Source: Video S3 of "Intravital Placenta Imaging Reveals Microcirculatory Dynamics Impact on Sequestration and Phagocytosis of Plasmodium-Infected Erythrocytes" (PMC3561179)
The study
The authors expose the placenta of living, anaesthetised pregnant mice and film the labyrinth, the inner region where maternal and fetal circulations exchange, to study maternal blood flow and the behaviour of infected red cells.

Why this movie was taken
It looks closely at placental tissue and maternal blood spaces in an infected placenta. BALB/c females mated to CFP-expressing males were infected with GFP-labelled Plasmodium berghei ANKA on gestational day 13 and imaged on day 18. Blue is CFP-positive, fetal-derived placental tissue; black regions are described as blood spaces (fetal red cells are also CFP-negative). Single panel, two-photon, one focal plane, 1.8 s per frame, about 9 min, clock in minutes. Scale bar 20 µm according to the matching caption. White and green arrows mark two regions of interest.

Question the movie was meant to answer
How do the placental tissue and the blood spaces behave over several minutes, particularly at the two arrowed regions?

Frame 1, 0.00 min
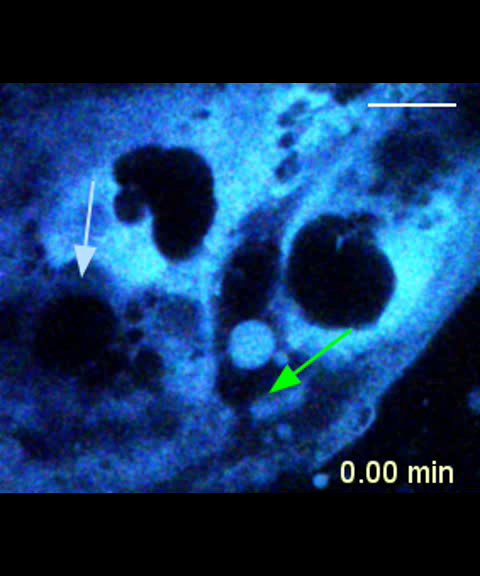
The labyrinth is the exchange region of the mouse placenta. Maternal blood percolates through sinusoids lined by fetal trophoblast rather than endothelium, while fetal blood runs in capillaries on the other side of a thin trophoblast barrier. Because the father carried CFP, trophoblast and other fetal-derived cells fluoresce, while maternal blood is dark. In *P. berghei* infection, infected red cells can collect in these sinusoids. The movie asks whether the tissue around the blood holds its shape or remodels over minutes.

At the start, thick, continuous CFP-positive tissue encloses several sharply bounded dark spaces, the largest about 25 µm across, wide enough for many red cells. They are probably maternal sinusoids, but fetal capillaries or large vacuoles could look alike in one plane. Beside the space at the white arrow, the tissue holds smaller dark compartments of about 3–6 µm, possibly vacuoles or narrow branches of the space. Near the green arrow, a smooth CFP-positive body about 10 µm wide lies within an elongated dark space, with smaller rounded bodies nearby. It could be a detached fetal cell, a trophoblast bleb, or a protrusion cut in cross-section.

No distinct GFP-labelled parasite is evident here, and one frame cannot show whether blood is flowing or the walls are moving.

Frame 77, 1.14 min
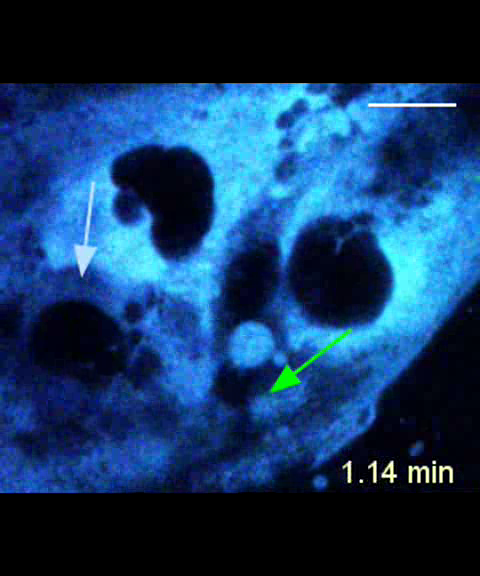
The blood space at the white arrow slowly narrows. The trophoblast wall at the arrow tip sinks about 2 µm into it, and the darkest part of the lumen loses about a tenth of its area. The space already communicates with a smaller compartment on the side facing the green arrow. Between them stand small CFP-positive remnants, with a dark gap, and these hold their place and brightness throughout, so they look like stable struts or folds. Such slow narrowing could come from a slight fall in filling, from trophoblast spreading, or from the tissue shifting a little in depth. The large spaces also lose some area, about 2% and 7%, so a small depth shift is plausible.

Beyond the tissue's outer margin, about a dozen separate bodies cross the wide dark region, from about 1 µm up to 10 µm across. Almost all are visible for a single 1.8 s scan, as expected if brisk flow carries them, so this is probably a perfused channel. They shine like the CFP-positive tissue, which fits fetal-derived cells or fragments better than GFP-labelled parasites. One 3 µm body stays fixed at the margin. No body crosses the enclosed spaces, so these probably carry little flow or lie outside that stream.

At the green arrow, the 10 µm CFP-positive body stays put and the dark space beneath it barely changes. The body is probably attached.

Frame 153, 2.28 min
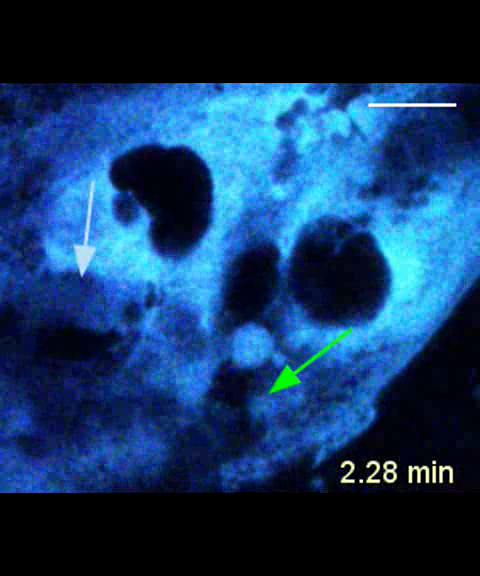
The trophoblast wall at the white arrow suddenly gives way and the blood space collapses. Until 1.75 min the cavity stays rounded, roughly 18 µm deep. The wall at the arrow tip then jumps about 2.5 µm inward within about 5 s and 5 µm within about 18 s, slowing as it goes. The space is half as deep after roughly 16 s and a slit about 7–8 µm deep by 2.28 min. The opposite wall hardly moves, although a shallow pocket beside it fills with dim CFP-positive tissue. The adjoining compartment on the green-arrow side fades at the same moment, as expected if the two are connected and empty together.

The sudden start and the slowing fit a wall pushed in when pressure falls or the contents escape, and the speed is faster than cells usually crawl. Active contraction could contribute. A fold of tissue could also slide into the focal plane from one side, but the large neighbouring spaces change by no more than about 5% during the rapid phase, so the event is local.

At the green arrow the body stays anchored while the dark space beneath it enlarges steadily, from about 50 to 75 µm². This began before the collapse, by about 1.5 min, and shows no jump during it, so the collapse did not start the opening.

Bodies keep crossing the dark region outside the margin, one of them about 8 µm long, while none crosses the enclosed spaces.

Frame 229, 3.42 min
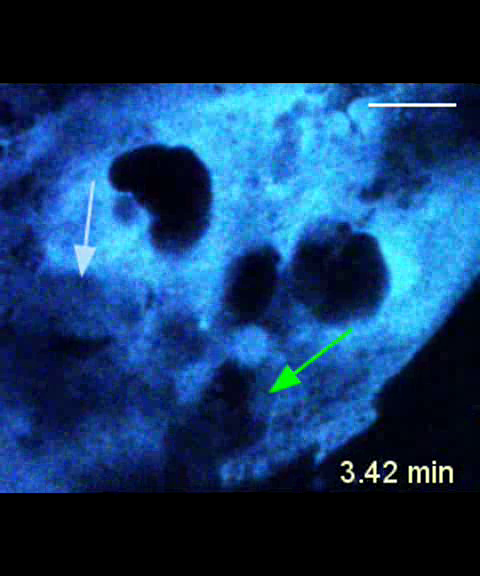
The blood space at the white arrow is still closing, but far more slowly than during its first collapse. Its slit narrows from about 7 to 4 µm deep over the minute and now shortens too, from roughly 18 to 15 µm, while the small compartments beside it fade into CFP-positive tissue. This slow phase fits trophoblast walls settling together once most of the contents have left, perhaps helped by cytoplasmic spreading.

At the green arrow the opposite happens, and faster than before. The dark space deepens and widens beneath the anchored body, growing by about half, and the trophoblast on its side facing the white arrow becomes a distinct lobe. Blood displaced from the closing space could add to this one, but the opening was under way before the collapse and no connection is visible, so displaced blood is unlikely to be its main cause.

A bright spot about 3 µm wide comes into view between the arrows from about 2.6 min and stays put. The anchored body meanwhile dims and softens steadily, and the large spaces lose about 8–13% of their area. Slow drift in depth therefore probably adds to the slower changes, including some of the opening.

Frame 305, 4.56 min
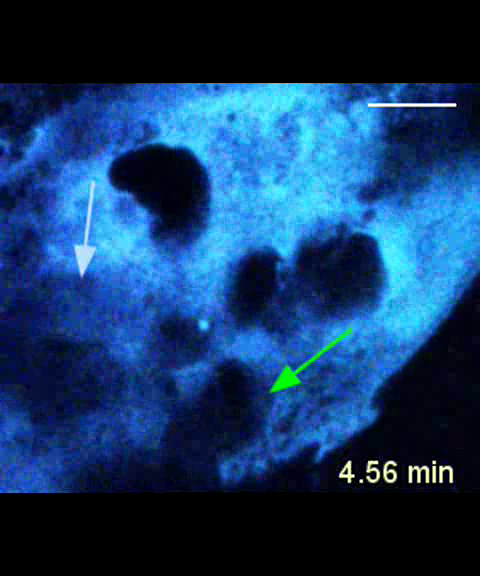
The blood space at the white arrow finishes closing in this plane. Its slit is still recognisable at about 4.1 min, then loses contrast and merges into dim, ill-defined CFP-positive tissue by 4.56 min. The trophoblast walls have probably come together, but residual lumen could persist above or below the plane.

The response remains uneven. The space at the green arrow keeps enlarging, while the CFP-positive lobe bordering it shrinks to a wedge and the anchored body blends into a broader bridge. Between the two arrows, a compartment that had looked faint becomes darker and better defined. This fits fluid or blood shifting locally between spaces, though nothing is seen moving through them. The bright spot beside that compartment sharpens to about 2.4 µm in the same place, so it is probably held in or on the trophoblast; it could be cell debris or a parasite, but its identity is unresolved.

To the side of the white arrow's tail, a thin CFP-positive strand sharpens between dark spaces, probably a trophoblast septum. The large spaces now lose another 12–22% of their area and their sharp lower margins, so a slow shift in tissue depth probably contributes more here than during the rapid collapse, and may also bring the septum into view.

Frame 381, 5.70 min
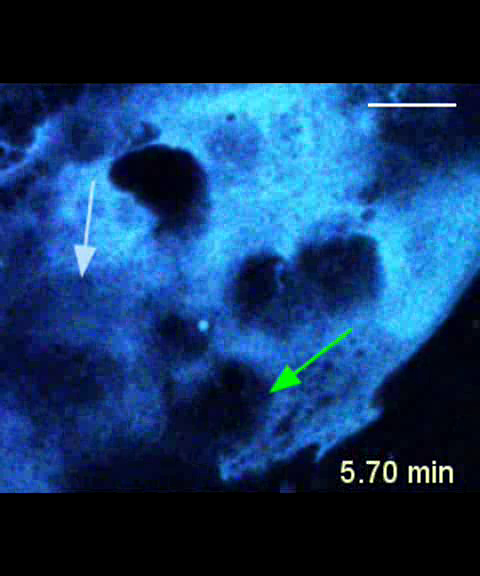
The trophoblast around the blood spaces has settled into a slower phase, with no rapid collapse or opening in this interval. The space at the white arrow does not reopen, so its closure has lasted more than a minute in this plane. That fits walls staying together with too little pressure to separate them, although lumen could remain at another depth.

The space at the green arrow stays open and stops enlarging at about 5 min, while the CFP-positive bridge between it and the small compartment dims and frays. The trophoblast there may be thinning, or sliding out of the plane.

To the side of the white arrow's tail, thin CFP-positive septa now stand out sharply between dark spaces that roughly double in area. This looks like a branching set of small blood spaces, though they could be opening or simply entering the plane.

The larger spaces gradually lose area at their lower margins, and a dim round patch about 12 µm wide becomes clearer in the thick tissue beside the largest one. It could be a nucleus or the edge of a deeper space. Such widespread gradual change favours slow tissue drift. The bright spot stays sharp and fixed, so any drift is probably only a few micrometres, and the spot is held rather than carried by blood.

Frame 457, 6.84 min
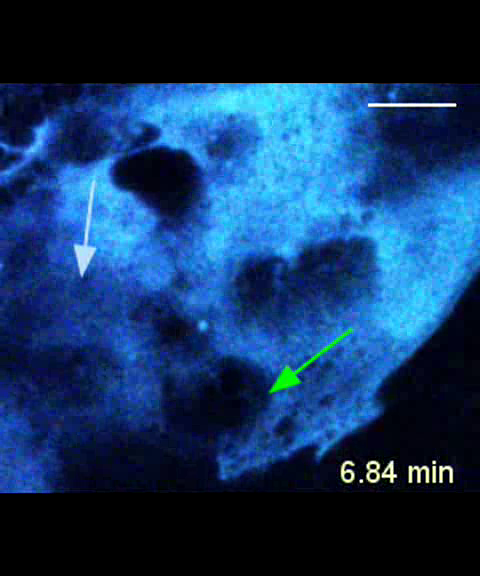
The trophoblast continues its slow reshaping, and the space at the white arrow stays closed in this plane. At the green arrow, the CFP-positive bridge between the open space and the small compartment beside the bright spot keeps dimming, by about a quarter, but still separates them. The compartment lengthens toward the white arrow, and a thin dark seam becomes clearer between it and the largest space, outlining a rounded CFP-positive lobe. These cavities may be parts of one branching blood space, with the trophoblast partitions thinning, but nothing is seen passing between them.

To the side of the white arrow's tail, the dark spaces between the CFP-positive septa again nearly double in area, so this corner opens while the enclosed spaces shrink.

In the tissue strip beside the green arrow, one dark pocket a few micrometres wide stands out among finer ones, but no two pockets are seen to merge. They could be vacuoles or small channels cut at slightly different depths.

The paired spaces pale and lose their lower margins, while the dim round patch gains a darker off-centre core, so it may hold a deeper space or a nucleus coming into view. Tissue drift therefore probably still contributes, and may explain some of the fading bridge. The bright spot stays fixed and only slightly dimmer.

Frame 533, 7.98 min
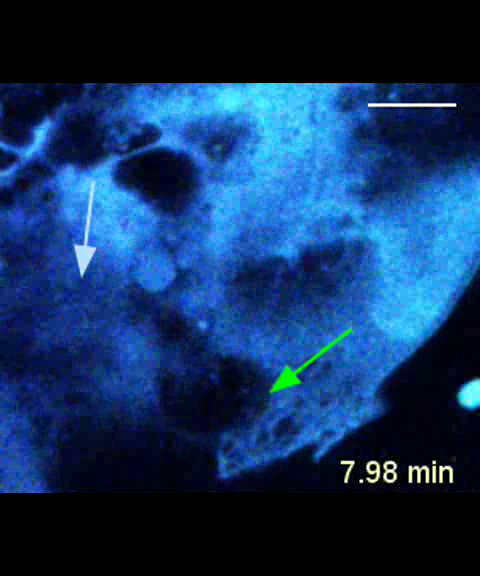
A round CFP-positive body becomes distinct between the arrows while the paired spaces keep fading in this plane. The lobe outlined earlier by the dark seam is now a smooth disc about 10 µm across, with a darker border around much of it. It keeps its size as its outline sharpens, which favours a stable body or protrusion coming into the plane over a swelling bleb.

At the green arrow, the bridge loses about a third of its remaining brightness and is almost gone, so the open space and small compartment now look nearly continuous. The trophoblast there may have thinned, or slid out of the plane. In the nearby strip, dark pockets separated by thin septa stay visible and a second larger one appears beside the first, again with no merging seen. The dark spaces to the side of the white arrow's tail also keep enlarging between their septa.

In the large dark region beyond the outer margin, bodies still pass as they have since the start, including one at least 6 µm wide and brighter than the tissue. Probably they are carried by flow; they could be fetal cells or fragments, or other bright blood cells. None passes through the enclosed spaces.

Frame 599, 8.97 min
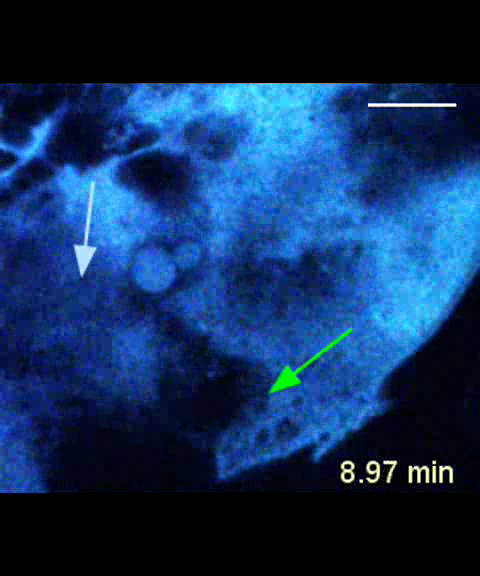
The trophoblast keeps its new arrangement to the end: the space at the white arrow stays closed in this plane for over four minutes, while the green-arrow space remains open and nearly continuous with the channel beside the round body. That body holds its size and place, favouring a probably attached cell, stable bleb or cross-cut protrusion. A second round CFP-positive body, about 6 µm wide, gradually becomes distinct against it from about 8.2–8.5 min. It could be another bleb, but its slow sharpening, while the first body does not change, fits a new depth coming into view.

The dark spaces to the side of the white arrow's tail go on enlarging between their septa, and the largest enclosed space keeps shrinking and paling. The foamy pockets in the strip beside the green arrow persist with little net change.

The long-fixed bright spot dims further but is still faintly visible in the same place near the end. It rose slowly into view and fades as slowly, so it is probably drifting out of the plane, not detaching.

The bright body outside the margin is gone by the next scan, within 2 s, and a smaller one about 4 µm wide flashes by at about 8.9 min. Flow outside the tissue therefore probably continues to the end, while the enclosed spaces show no passing bodies.

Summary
In the labyrinth, fetal trophoblast lines the maternal blood sinusoids, so its shape sets how wide those channels are. Here the CFP-positive tissue changed unevenly over nine minutes. At the white arrow, the space narrowed slowly at first. At 1.75 min the wall at the arrow tip suddenly moved in, about 5 µm within 18 s, halving the depth in roughly 16 s. The space was a slit by 2.28 min and was lost from this plane between 4.1 and 4.56 min without reopening. The wall was probably pushed in as the contents left or pressure fell.

At the green arrow, dark space enlarged steadily from about 1.2–1.5 min, before the collapse, and levelled off near 5 min. The trophoblast bridge beside it faded, and by 7.98 min the space looked nearly continuous with the adjoining compartment. The two largest spaces shrank slowly throughout, while dark spaces divided by thin CFP-positive septa came into view to the side of the white arrow's tail from about 4 min and grew to the end. Such widespread gradual change suggests that tissue drift in depth added to any remodelling.

Outside the tissue margin, bright bodies up to about 10 µm crossed a wide dark region from start to end, almost all gone within one 1.8 s scan. None crossed the enclosed spaces. The outer region is probably perfused, while the enclosed spaces carry little flow or lie outside that stream.

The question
The movie answers the question partly. The placental tissue does not look static: within this plane, one blood space closes while another opens nearby. The best evidence for real movement is the collapse at the white arrow between 1.75 and 2.1 min, because it starts abruptly and the large neighbouring spaces change by only about 3–5% meanwhile. Opening at the green arrow shows by comparing 1.14, 2.28, 4.56 and 8.97 min, but is less certain because it is as gradual as the drift. It began before the collapse and did not jump with it, so blood displaced from the white-arrow space is unlikely to be its main cause. The same group later described trophoblast as opening and closing maternal blood spaces (PMC6305765). This movie does not show what drives the changes, whether the enclosed spaces are maternal sinusoids, fetal capillaries or vacuoles, or whether infection causes the changes. The uninfected movie of the study labels plasma, not trophoblast, so it is no direct comparison, and no GFP parasite is resolved here.

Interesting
1. The white-arrow space closes in two phases, fast then slow, and mainly by movement of one wall. This could mean draining or a pressure drop followed by slow settling of trophoblast walls; active contraction or a fold sliding into the plane are other possibilities. I am fairly sure of the timing, but not of the cause. Fast z-stacks with a plasma dye and an actin reporter, in infected and uninfected placentas, would test it.

2. Smooth, round CFP-positive bodies of about 6–10 µm border or sit in dark spaces (0.00, 2.28 and 8.97 min), and bodies of similar brightness, mostly smaller, rush past outside the margin (for example at 0.78, 2.58 and 7.98 min). The fixed ones could be trophoblast blebs, fetal cells, or protrusions cut in cross-section, and the moving ones could be fetal cells or fragments shed into blood. I am confident that some move and some do not, but not that they are related. Membrane and nuclear labels with 3D imaging, plus a search for CFP-positive fragments in maternal blood, would separate these.

3. The tissue strip beside the green arrow holds rounded dark pockets, clearest at 6.84 and 8.97 min. They could be vacuoles, fluid transport compartments, or small channels. Their presence is clear, but their growth is doubtful given drift, and none is seen to merge. A fluid-phase tracer and electron microscopy of the same region would identify them.

